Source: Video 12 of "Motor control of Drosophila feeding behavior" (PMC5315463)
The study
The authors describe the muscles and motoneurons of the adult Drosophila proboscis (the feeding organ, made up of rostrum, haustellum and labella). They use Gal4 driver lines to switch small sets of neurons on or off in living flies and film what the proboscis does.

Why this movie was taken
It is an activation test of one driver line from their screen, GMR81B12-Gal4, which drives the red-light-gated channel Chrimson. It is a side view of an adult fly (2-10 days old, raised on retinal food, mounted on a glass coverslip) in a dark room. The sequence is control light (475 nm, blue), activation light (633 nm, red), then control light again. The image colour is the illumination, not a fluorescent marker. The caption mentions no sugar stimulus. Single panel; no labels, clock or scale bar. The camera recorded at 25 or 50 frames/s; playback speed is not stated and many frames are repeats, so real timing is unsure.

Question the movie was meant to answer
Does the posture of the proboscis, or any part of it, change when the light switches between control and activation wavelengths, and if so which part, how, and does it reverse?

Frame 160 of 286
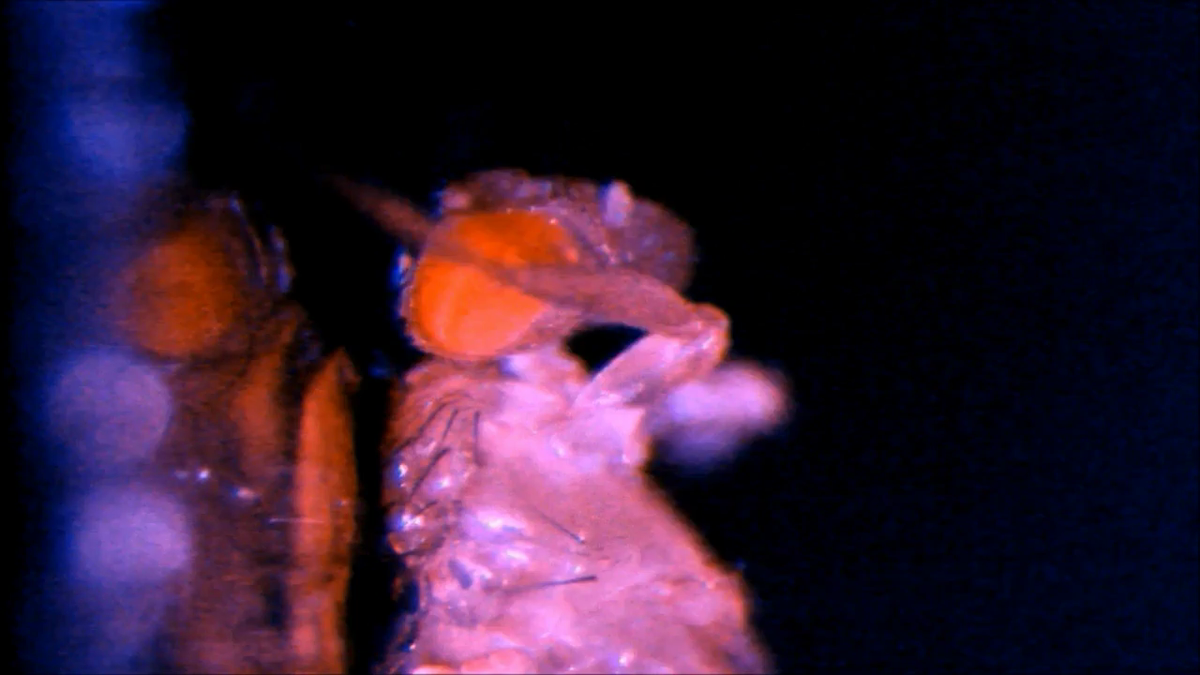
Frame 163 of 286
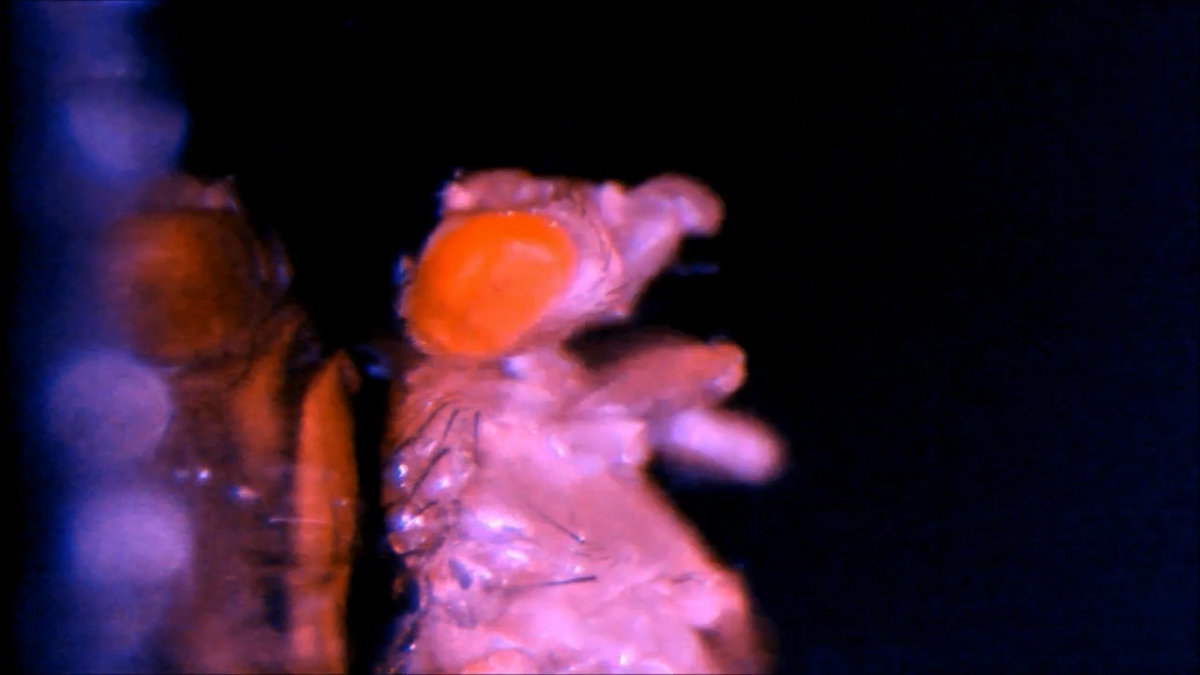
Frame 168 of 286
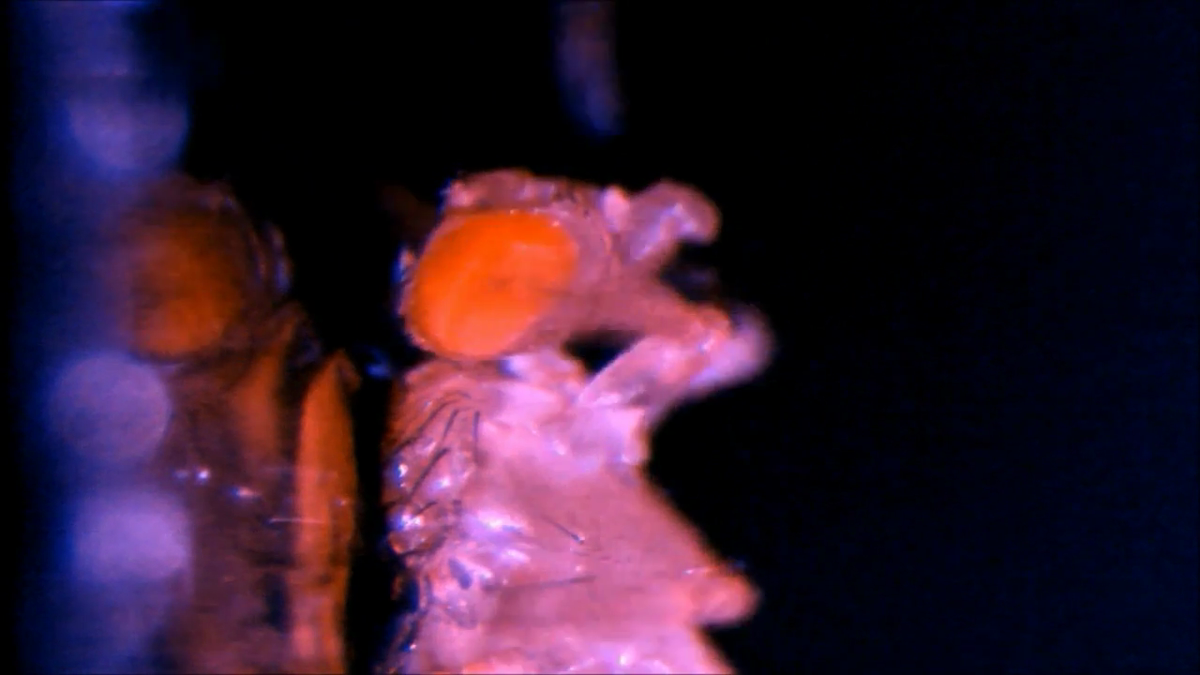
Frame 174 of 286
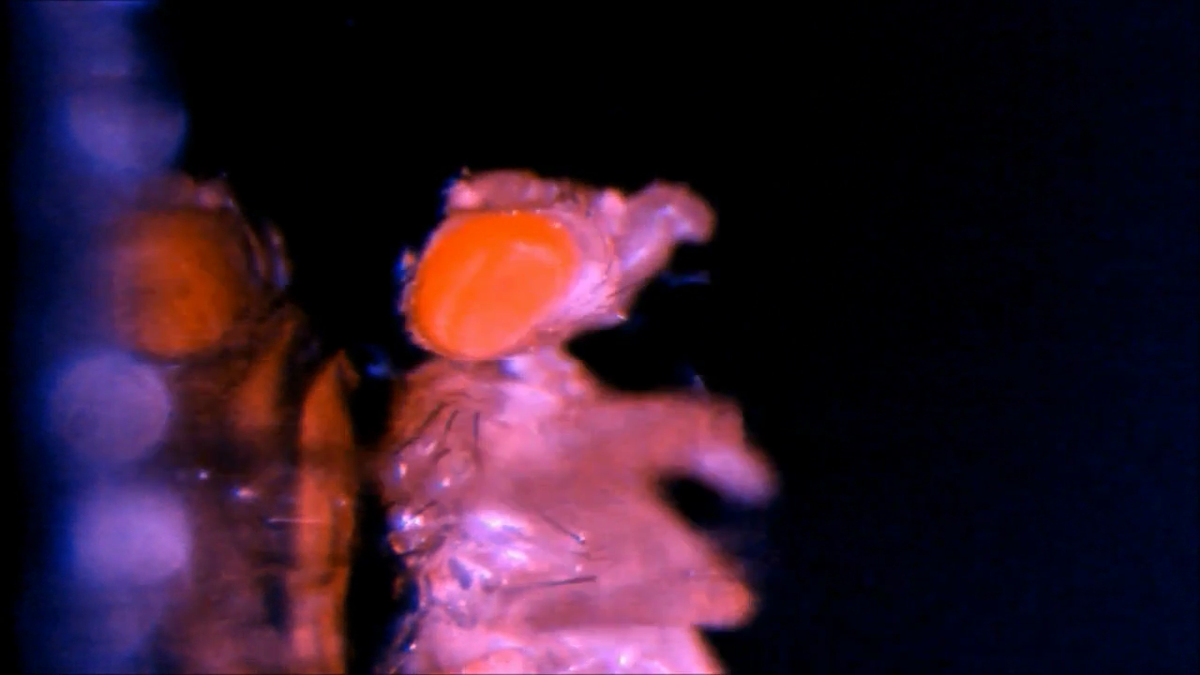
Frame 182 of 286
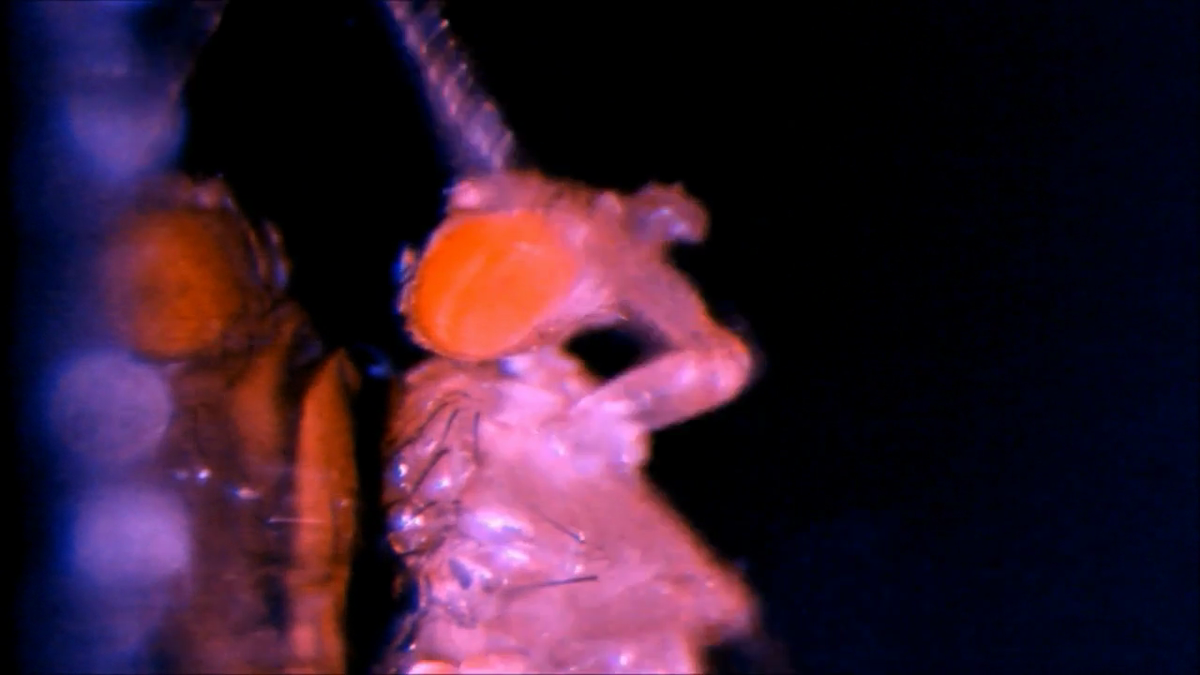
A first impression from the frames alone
The labella swing out alone: a late feeding step appears without the earlier joint movements. Seen: the folded mass is present at 160, unfolding at 162, and a hooked stalk by 163. The stalk is held through 228 and is partly refolded at 232, while the pale lobe beside it is not carried outward between 160 and 174. Established: taste-driven extension normally recruits rostrum, haustellum and labella in sequence, and other work cited in the notes places the labellar extensor motoneuron mn6 in this line. Inference: direct drive of a distal motoneuron bypasses the sequence, so labellar extension does not need proximal movement first. A small haustellum contribution remains possible.

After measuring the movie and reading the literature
Red light unfolds the tip of the proboscis
When red light drives one fly's motor nerve cells for the mouthpart tip, the tip swings out without the base of the mouthpart lifting and folds back soon after the light ends; the source paper already reports and counts this, and whether the middle segment also moves a little could not be settled here.

Two limits come first. The haustellum angle could not be measured, so "the labella swing out alone" is shown for the rostrum but not for the haustellum. And this movie is 1 fly and 1 pulse, so the cause rests on the paper's counts.

A fly normally reaches for food in order: rostrum lift, haustellum extension, labella extension, labella spreading (Figure 1). In this GMR81B12>Chrimson fly the tip unfolds when red light comes on. Red first appears at frame 160. The proboscis is folded at 160, opening at 161-162 and a hooked projection at 163. Its upper outline rises about 29-46 px between 156 and 163 while the palp, which rides on the rostrum, moves 2 px or less. It stays out into blue light at 228-231 and is folded by 234-236, so the colour change did not merely reveal it.

Some measurements are less tidy. The palp scatters over 608-619 px before the pulse and drops 9 px by frame 195, more than the vertex does. In Video 11, where heat drives the same line, head-aligned frames show the distal mass and its crease moved about 45 px outward and upward (by eye). A purely labellar pivot need not look like that, so a modest haustellum contribution stays open.

The movement repeats in 1 of 1 other activation movie of this line. In Video 4 the rostrum-lifting line carries the palp out, a positive case for the palp test; Video 7 shows a larger extension.

The explanation is the source paper's: MN6 drives muscle 6, at the labellar base. The text names Video 12, Figure 7 shows the posture, and Supplementary file 1 counts labella extension in 70 of 70 Chrimson and 46 of 47 TrpA1 flies, with none in controls. These counts do not score haustellum stillness.

That driven labellar extension does not need rostrum lifting first is supported. That the natural sequence needs no preceding step is tested by the paper's silencing experiments, not here, and has an exception: with MN6 silenced, leg-evoked spreading fails.

The nearest other paper, McKellar et al. 2020, gets labellar extension with an mn6 split line, finds mn10 and variable mn1 in GMR81B12, and reports side effects of the labellar lines on other proboscis movements.

What is left as new is a weak sag of the tip during the pulse, about 15 px beyond the palp's drop, with head rotation not excluded. Observation confirmed, interpretation partly supported, already in Figure 7.

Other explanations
1. Small haustellum rotation accompanies the labellar swing. For: bodily outward shift in Video 11 after head alignment; side effects reported by McKellar. Against: palp still at onset, but the palp reports the rostrum, not the haustellum. About 40%; compatible with the main explanation.
2. Spontaneous or grooming movement. Against: locked to the light in 1 of 1 pulse, held while legs are away (195, 225), controls 0/20, 0/23, 0/31. About 1%.
3. Lighting only reveals the stalk. Against: folded shape seen in red at 160-162 and extended shape in blue at 228-231. Under 1%.
4. Response to seeing red light or heat. Against: driver-only 0/23, UAS-only 0/31, wild type 0/20 under Chrimson conditions; w1118>Chrimson red displacement n.s. in Figure 9E. No retinal-free control found. About 1%.
5. mn10 or mn1 in the line causes it. Against: mn1 retracts the proboscis; the mn6 split line reproduces the movement. mn10 excluded only by inference. About 3%.

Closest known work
PMC5315463 (source, opened in passages and figures): same line, movie, movement and main conclusion. What is left here: a palp measurement at one onset, a weak sag, and the open haustellum question.
PMC7316511 (McKellar et al. 2020, opened in passages): nearest other paper. mn6 split-GAL4 (GMR18B07 x GMR81B12) with CsChrimson gives labellar extension, n = 16 flies per genotype, with a matching silencing phenotype. It measures rostrum and haustellum angles (Figure 9K, L, figure not viewable here) and finds mn10 and stochastic mn1 in GMR81B12. It differs by the cleaner driver.
PMC9882754 (search abstract only, not opened): labellar mechanosensors feeding the extension and spreading circuits; relevant to feedback only.

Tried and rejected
Eye centroid as a drift reference: unstable because legs cross the eye. Vertex template: match falls to 0.55-0.7 after frame 211, so late sag was not scored. Right-edge and box measures are disturbed by passing legs (148, 184, 188, 270-272). Head alignment: correlation 0.97 for frame 163 but 0.83 for 231 and 237; its box includes the palp, so it is not an independent palp test. Haustellum angle: tried through alignment, ends not resolvable. A check failed on syntax and a check returned no output; rerun as checks.

